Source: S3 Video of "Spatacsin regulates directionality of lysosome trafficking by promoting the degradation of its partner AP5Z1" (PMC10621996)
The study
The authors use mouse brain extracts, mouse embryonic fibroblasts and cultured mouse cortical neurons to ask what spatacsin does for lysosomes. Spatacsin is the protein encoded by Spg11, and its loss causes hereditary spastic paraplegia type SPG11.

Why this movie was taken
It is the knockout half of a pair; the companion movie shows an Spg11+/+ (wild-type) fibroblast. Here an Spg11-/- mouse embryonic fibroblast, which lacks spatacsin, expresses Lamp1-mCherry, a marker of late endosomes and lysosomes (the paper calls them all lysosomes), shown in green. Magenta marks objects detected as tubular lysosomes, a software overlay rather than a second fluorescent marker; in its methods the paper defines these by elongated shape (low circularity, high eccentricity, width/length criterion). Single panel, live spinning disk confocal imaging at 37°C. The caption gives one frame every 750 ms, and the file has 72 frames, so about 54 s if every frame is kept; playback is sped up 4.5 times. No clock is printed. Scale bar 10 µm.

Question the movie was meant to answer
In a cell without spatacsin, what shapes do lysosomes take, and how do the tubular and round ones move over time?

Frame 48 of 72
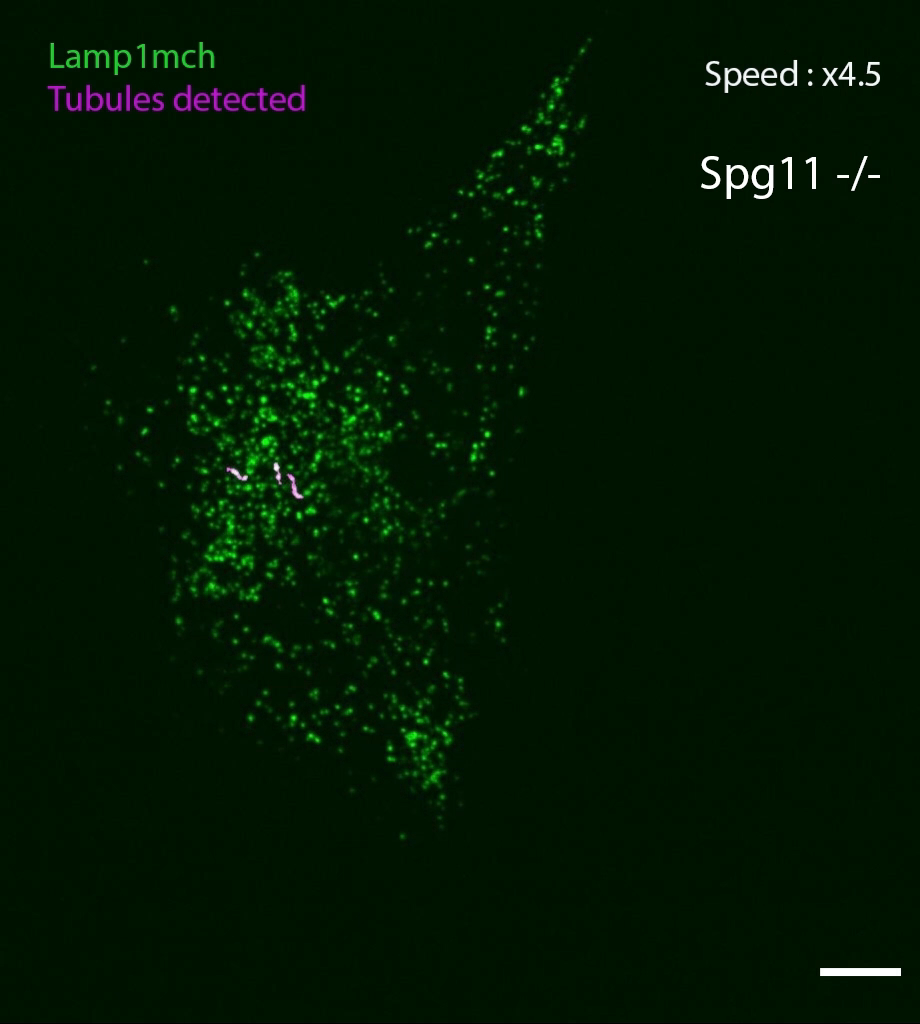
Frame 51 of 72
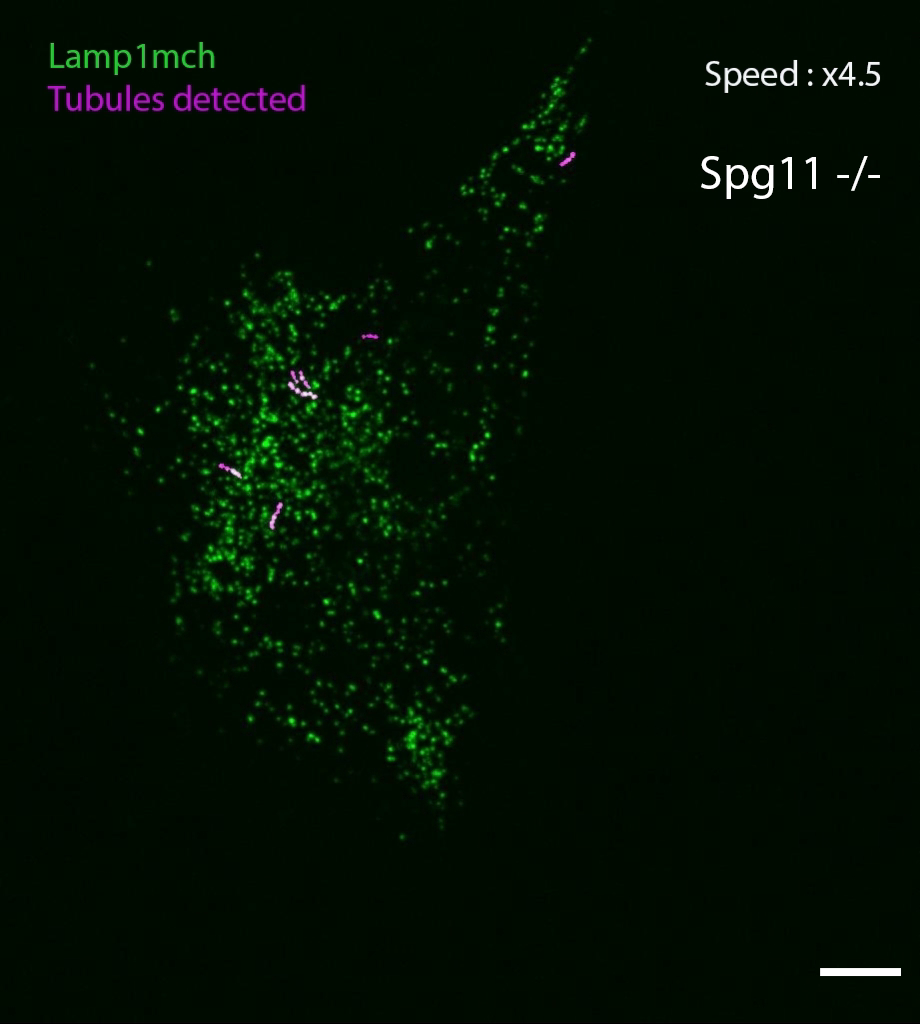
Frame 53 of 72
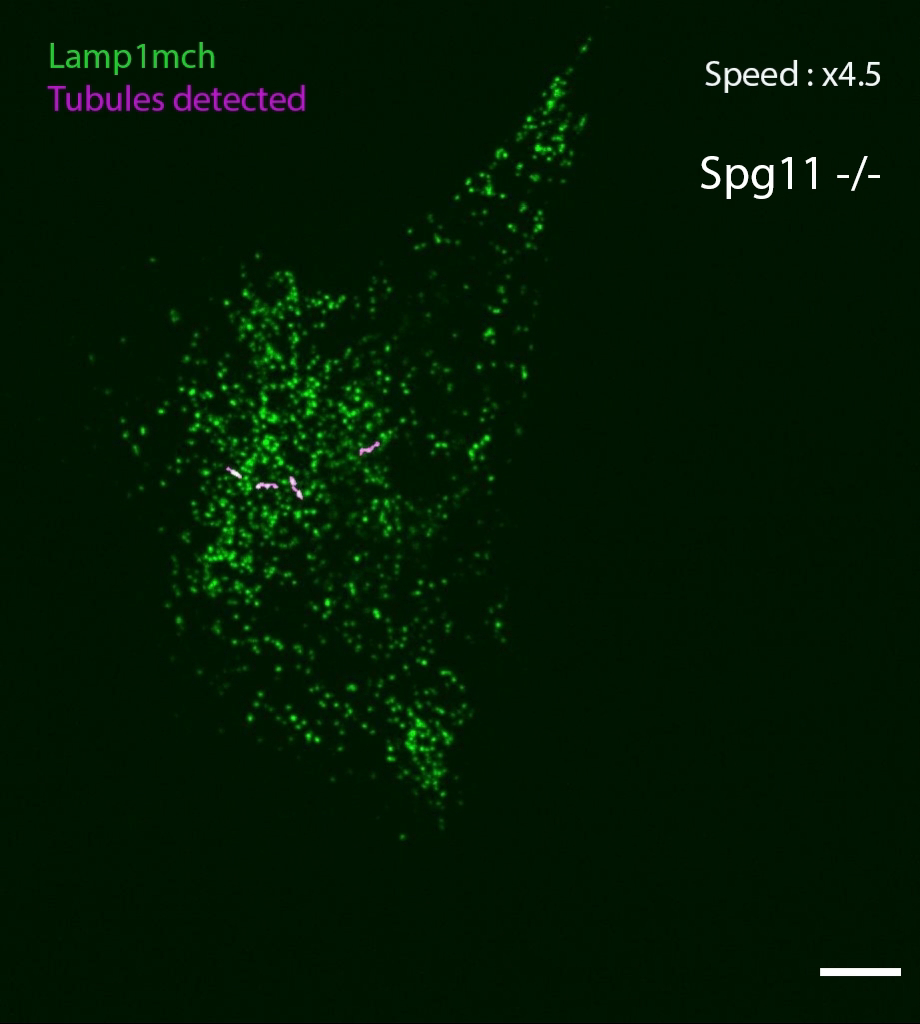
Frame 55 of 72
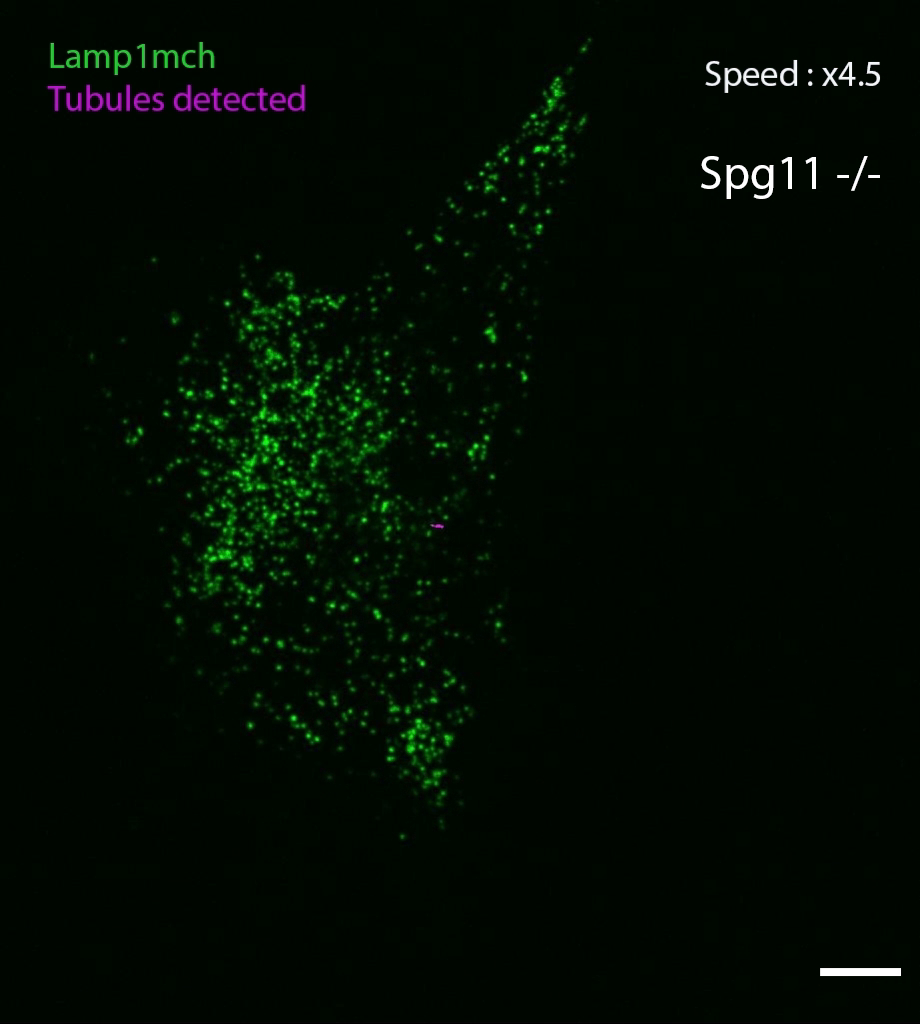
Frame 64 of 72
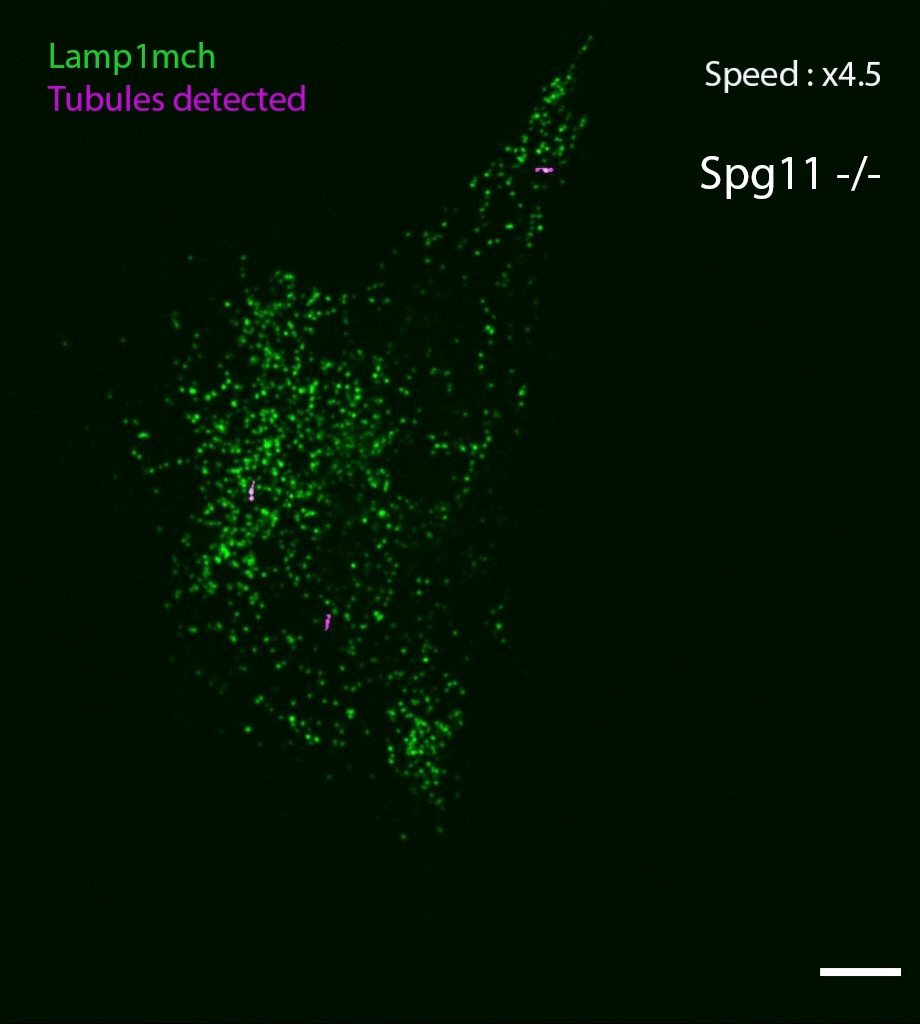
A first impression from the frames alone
One lysosome retracts its tubule into a round body, then re-extends slowly without visible scission. The notes follow one Lamp1 object throughout. It shortens from about 2.7 to 2.3 µm, folds into a lobed body, becomes a circle about 1.9 µm across at frame 55 with no signal loss and no fragment beside it, stays compact for about 4 s, then reaches 2.5-3 µm and is flagged again at frame 68. Lysosomal tubules in other cells are commonly extended by motors and resolved by scission. Here a whole tubule is taken back and drawn out again. Re-extension (about 0.5 µm in 3 s) is much slower than this lysosome's earlier outward shift (about 0.7 µm/s) or motor runs in the same cell. A possible reading, which is inference, is that without spatacsin membrane can still be pulled out but the tubule is not held or committed to scission. It is one organelle, and tilting in depth could explain part of the rounding.

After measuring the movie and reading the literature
One lysosome swaps its bright and faint ends
In a mouse cell lacking spatacsin, one elongated lysosome at the cell edge rounds up for about five seconds and lengthens again without visibly splitting, but its bright body has moved to the other end, so it is more likely an organelle reversing direction over its own tail than one tubule pulled in and pushed out.

What could not be tested comes first: there is one focal plane and one marker, so depth, microtubules, motors and membrane continuity are unknown. The event was confirmed in one lysosome.

That lysosome lies at the sparse upper-left edge of an Spg11-/- fibroblast. The first reader's sequence of shapes is there. Its long dimension falls from about 3.0 µm to 2.0 µm in frames 54-60 and returns to about 2.85 µm by the end. It is round in outline at frame 55, signal relative to a neighbour is not lost, and no fragment appears.

The reading of it changes. Along the lysosome's own axis, the inner tip of the faint tail stays still through frames 37-49 while the bright body moves toward it. After a lobed and then compact stage, the bright end continues inward and the faint part lies on the outer side; the bright spot has gone from 28% to 73% of the way along. So one tubule is not simply taken back and drawn out again. Nor is re-lengthening uniformly slow: about 0.46 µm comes in a single 0.75 s step.

I favour a connected body-and-tail lysosome that reverses direction, at about 55%. The body and tail are joined by a filled bridge before and after the event, at about two thirds of tail brightness, where two separate spots would leave almost none. Evidence on the other side: around frame 50 that test cannot decide and the compact frames were not tested; during frames 45-49 the tail is ahead of the moving body; and bright ends lead in only about two thirds of moving asymmetric lysosomes. Two lysosomes changing places, or a flip in depth, remain possible.

I then searched for other end swaps. In this movie 4 of 39 tracks were flagged, and by eye only this one holds. In the wild-type movie 5 of 64 were flagged; the two inspected are crowded and unconfirmed and three were not inspected. One against none says nothing about genotype, so a role for the missing spatacsin is untested.

The paper already states that lysosomes turn from round to tubular and back, and plots both changes in wild-type (23 pairs) and knockout (19 pairs) cells. Its authors told reviewers that losing spatacsin does not abolish these changes. Full retraction of lysosomal tubules is known elsewhere. What remains new is a swap of ends in one organelle, a small addition to a known kind of behaviour.

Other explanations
1) Two touching lysosomes changing places, about 17%. For: two lobes at f50-53; flagged swaps elsewhere were mostly crowded or touching spots; the connection test cannot discriminate at f50 and was not done for f51-60. Against: filled bridge in f37-49 and f61-72; an elongated second vesicle in contact could still fill it. 2) Constant-length tubule tilting or flipping in depth, about 15%. For: a flip would swap the ends and raise signal by about 30% when compact; single plane. Against: width sigma rises from 0.20-0.22 to 0.28 µm as length falls, and peak brightness dips at f50-53. 3) Retraction and re-extension of one tubule, the first reader's mechanism, about 12%. For: it does shorten and lengthen, and the outer extension does disappear at f33-37. Against: fixed inner tip and new growth at the opposite pole. 4) Display artefact, about 1%: the neighbour does not follow the change. 5) Spatacsin-specific failure to hold or cut the tubule is a cause laid on top of these: untested, no evidence from one organelle, and the paper plots round-tubular changes in wild-type cells too.

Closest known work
Nearest: PMC10621996 (source, opened): round-to-tubular and tubular-to-round changes in both genotypes. What is left as new: both changes in sequence in one lysosome, and the bright end swapping sides. PMC12459091 (opened at passages): lysosomal tubules extend by JIP4 and retract via RILPL1/dynactin; 'dynamic' events include those that 'retracted completely until their base'; differs in damaged lysosomes and LRRK2 overexpression. PMC4637876 (opened at passages): liposome-induced tubules in NIH3T3 cells alternate elongation and retraction. PMC4823757 (opened at passages): kinesin draws tubules from large liposomes at about 100 nm/s while small vesicles travel at about 500 nm/s. PMC8632344 (opened at passages): starved Spg11 knockout fibroblasts form fewer LAMP1 tubules. PMC6797781 (opened at passages): fewer lysosomal tubules without spatacsin; tubule fission seen occasionally.

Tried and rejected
Long-round-long scoring: the first version missed the target itself; the lower-threshold version found it but was swamped by neighbours touching and parting (11 tracks per threshold here, 13-26 in wild-type), so no rate is reported. Single-threshold length was dropped because background varies and the tail falls below threshold. A combined two-Gaussian fit and swap search returned no output and was replaced by the simpler checks. The two-spot comparison assumes point-like spots. Magenta overlay frames were left out of intensity means.

